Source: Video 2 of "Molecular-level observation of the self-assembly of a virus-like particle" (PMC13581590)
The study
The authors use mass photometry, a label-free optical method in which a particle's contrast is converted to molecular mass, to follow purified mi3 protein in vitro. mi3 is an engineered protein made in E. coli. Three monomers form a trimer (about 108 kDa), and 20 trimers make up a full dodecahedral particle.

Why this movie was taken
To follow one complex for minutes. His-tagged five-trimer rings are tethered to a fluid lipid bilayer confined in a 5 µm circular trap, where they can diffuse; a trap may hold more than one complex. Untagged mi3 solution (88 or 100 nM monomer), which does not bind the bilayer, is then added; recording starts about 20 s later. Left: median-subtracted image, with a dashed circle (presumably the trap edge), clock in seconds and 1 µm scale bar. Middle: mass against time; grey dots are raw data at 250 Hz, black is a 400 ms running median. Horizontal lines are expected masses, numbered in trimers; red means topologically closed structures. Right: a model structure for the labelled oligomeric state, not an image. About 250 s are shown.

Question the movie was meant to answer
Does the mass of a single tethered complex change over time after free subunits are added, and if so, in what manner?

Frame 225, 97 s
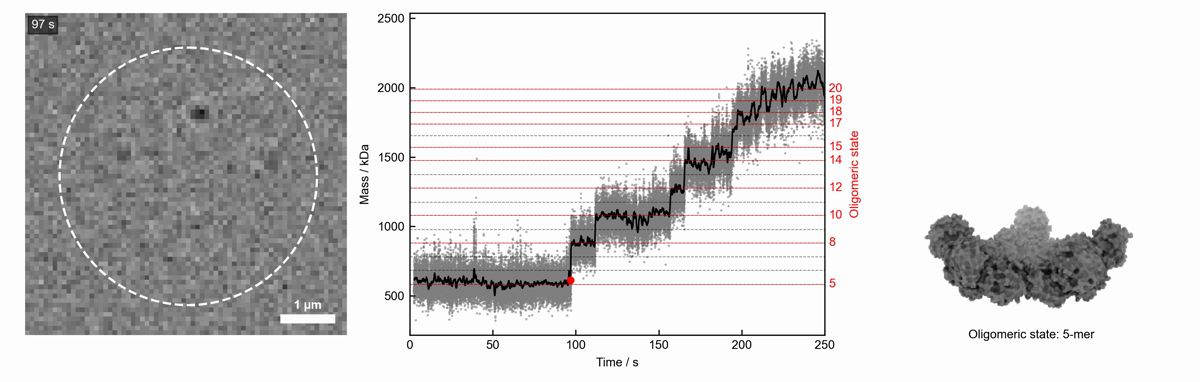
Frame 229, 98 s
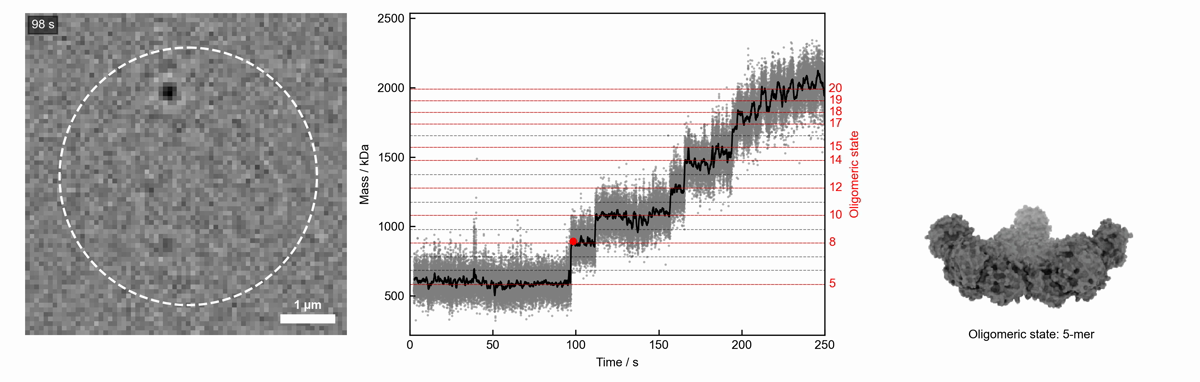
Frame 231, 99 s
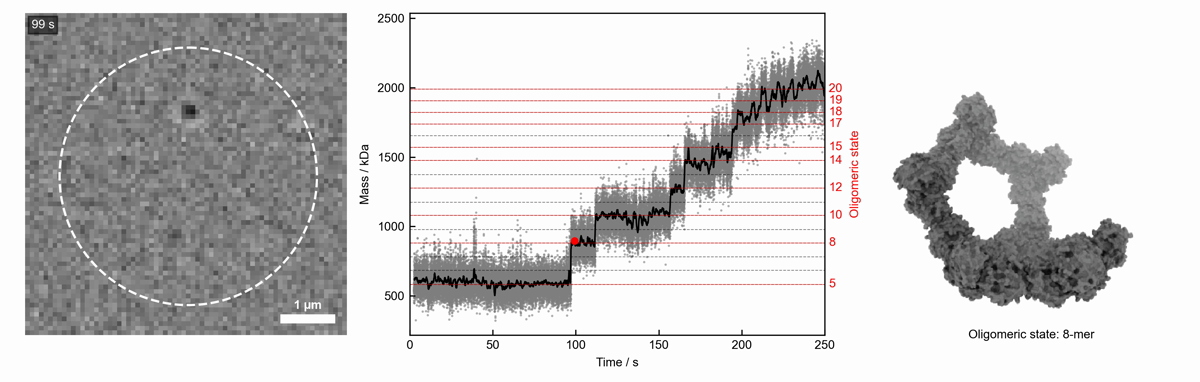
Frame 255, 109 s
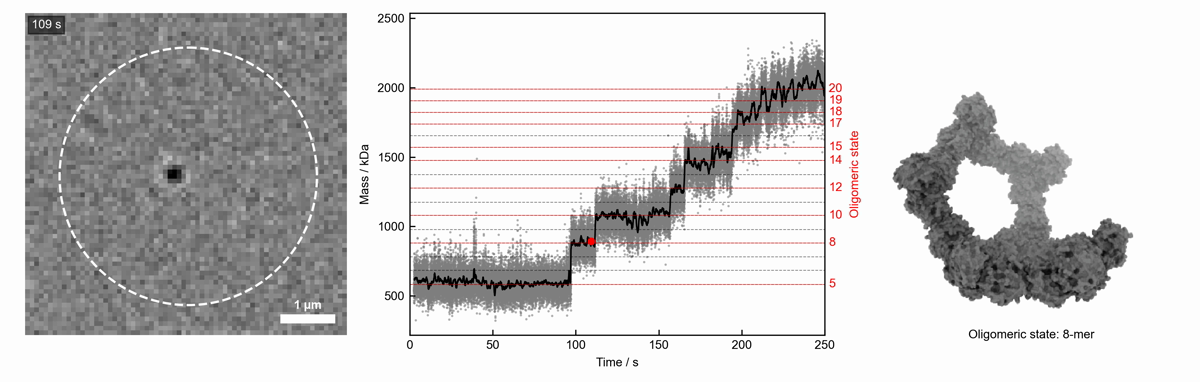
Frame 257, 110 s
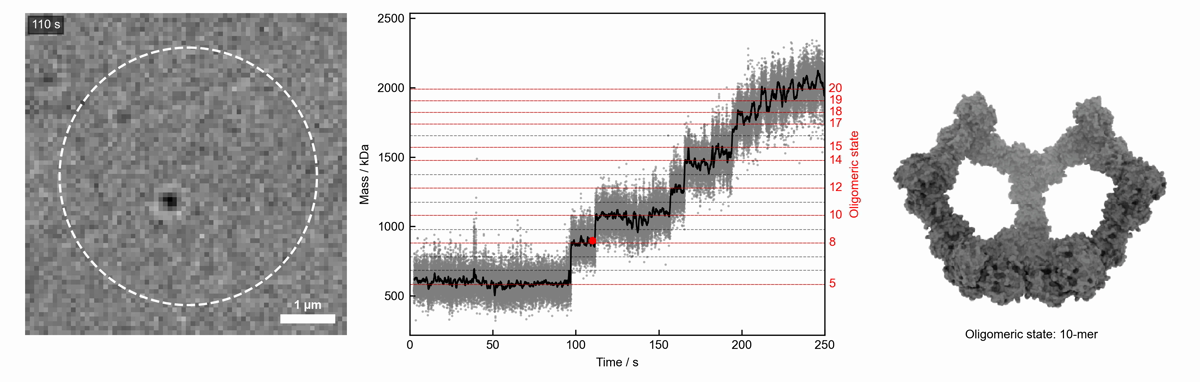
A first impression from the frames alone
Ring gains three trimers in what looks like one event, after a lag of nearly two minutes. Seen: the mass leaves the 5-trimer line at 97 s, reaches the 8-trimer line by 98 s and holds, with no 6- or 7-mer plateau. Inference: three independent trimers at about 30 nM would have to arrive and be kept within roughly half a second, after no trimer had been kept for about 117 s. That suggests either very fast binding with most dockings failing, or rare capture of a preformed two- or three-trimer oligomer. The two routes imply different nucleation mechanisms, and the 400 ms median cannot separate them.

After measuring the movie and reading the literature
Ring gains three subunits at once, as published
After about two minutes of waiting, one five-part protein ring jumps to eight parts faster than the trace can resolve; the authors already plot and explain this, although neither they nor the movie show whether the three parts arrived one by one or partly pre-joined.

First, what could not be tested: the raw 250 Hz data are not in the movie, and there is one ring at one concentration. So how the three trimers arrived is not observed.

The jump itself is real: one event in one movie. The ring sits at 600 kDa, moves from 612 to 858 to 901 kDa in three consecutive frames, and holds near 899 kDa until the next step. The particle image darkens at the same frame, although less than expected, in part because the display clips, and two single frames soon after look as pale as the ring. The lag is about 97 s on the clock, plus 20 s before recording.

Two details need correcting. For about half a second before the jump the trace rises to 692 kDa, near the 6-trimer level, and falls back. A faint second particle was close one frame earlier, as at the similar rise at 38 s; overlap or a failed docking are both possible. And free trimer is about 17 nM, not 30.

One abrupt step need not mean one arrival. In a rebuild of the authors' single-trimer model, hundreds of dockings fail and each successful crossing lasts about 0.1 s, below the 0.4 s median. Against this reading, every single-trimer-only run at 17 nM waits longer than the authors' 125 s bound, from 243 s to over 1,000 s. Uncertain rate constants may explain that, but I have not shown it.

The paper already reports the observation and its main explanation: this trace, the long-lived ring, and three trimers closing a face before any leaves, with individual dockings beyond resolution. By eye, about 21 of its 25 traces start as rings; none shows a clear lasting 6- or 7-mer plateau, though brief spikes occur and waits range from about 10 to 250 s. Bulk rates rise with trimer concentration to the power 2.4.

In the parts I read, the paper does not discuss capture of preformed oligomers. Its simulation lets fragments leave but not arrive. With equal per-arm rates, detailed balance makes such routes comparable to one-by-one arrival, and all scale as the third power of trimer. So the concentration test proposed by the first reader cannot separate them. That is a calculation on assumed rates, and no event here can be assigned to it.

Conclusion: a true observation, already published with its main explanation; a modest point stays open.

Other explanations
1. Capture of a preformed two- or three-trimer oligomer in this event (about 35%; compatible with the framework above). For: small oligomers are 9 +/- 3% of protein mass at 58 nM; detailed balance with equal per-arm rates has about two thirds of closures using at least one, and waits nearer the observed. Against: nothing in the trace requires it; equal rates and favourable geometry are assumptions. Not testable here.
2. Merger with a second tethered particle in the trap (under 10%). For: a faint second spot is near the ring in frame 222; his-tagged trimers are on the bilayer; my automatic detector found no second spot in frames 205-250 and none in 226-280. Against: by eye a faint second spot is still there in frames 227, 228, 230 and 232. The detector also missed visible spots before the jump, so its null is not evidence of disappearance, but the survival of the spot rests on a visual reading.
3. Linking, focus or immobilisation artefact (under 3%). For: Methods allow manual relinking when a trap holds more than one complex. Against: the image darkens at the same frame and the level is kept.
4. Short single-trimer dwells hidden by the median and plot: not excluded, and expected under the best explanation.

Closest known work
PMC13581590 (source, the only paper opened): same event, same trace, same explanation by three single trimers. What is left as new is only the untested point that capture of preformed oligomers would give the same concentration dependence. PMC4481223 (not opened, search abstract): hepatitis B core, trimer of dimers proposed as nucleus followed by dimer addition; different protein, no single-particle trace. PMC7838286 (not opened, search abstract): preformed designed hexamers co-assemble with dimers; shows oligomers can nucleate, not this route. Interferometric scattering of capsids on RNA is cited by the source as lacking molecular resolution; my search did not find it. No paper on oligomer-capture kinetics was opened, so the novelty of that point is unchecked.

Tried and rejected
6- and 7-mer dwells in the plotted grey dots: not possible, about 0.6 s per pixel. The 692 kDa excursion as a 6-mer intermediate: not secure, it fell back and a second particle was close. Automatic detection of the second particle: threshold too strict, missed spots visible by eye, so its null counts for nothing. Spot depth as an absolute mass scale: display-clipped from the 8-mer up. My earlier statement that all five steps, including 5-8, have one intermediate frame: wrong for 5-8, whose counted frame was the earlier excursion. Simulation at KD 2.5 uM without degeneracy: 4 runs, 1 closed, uninformative.

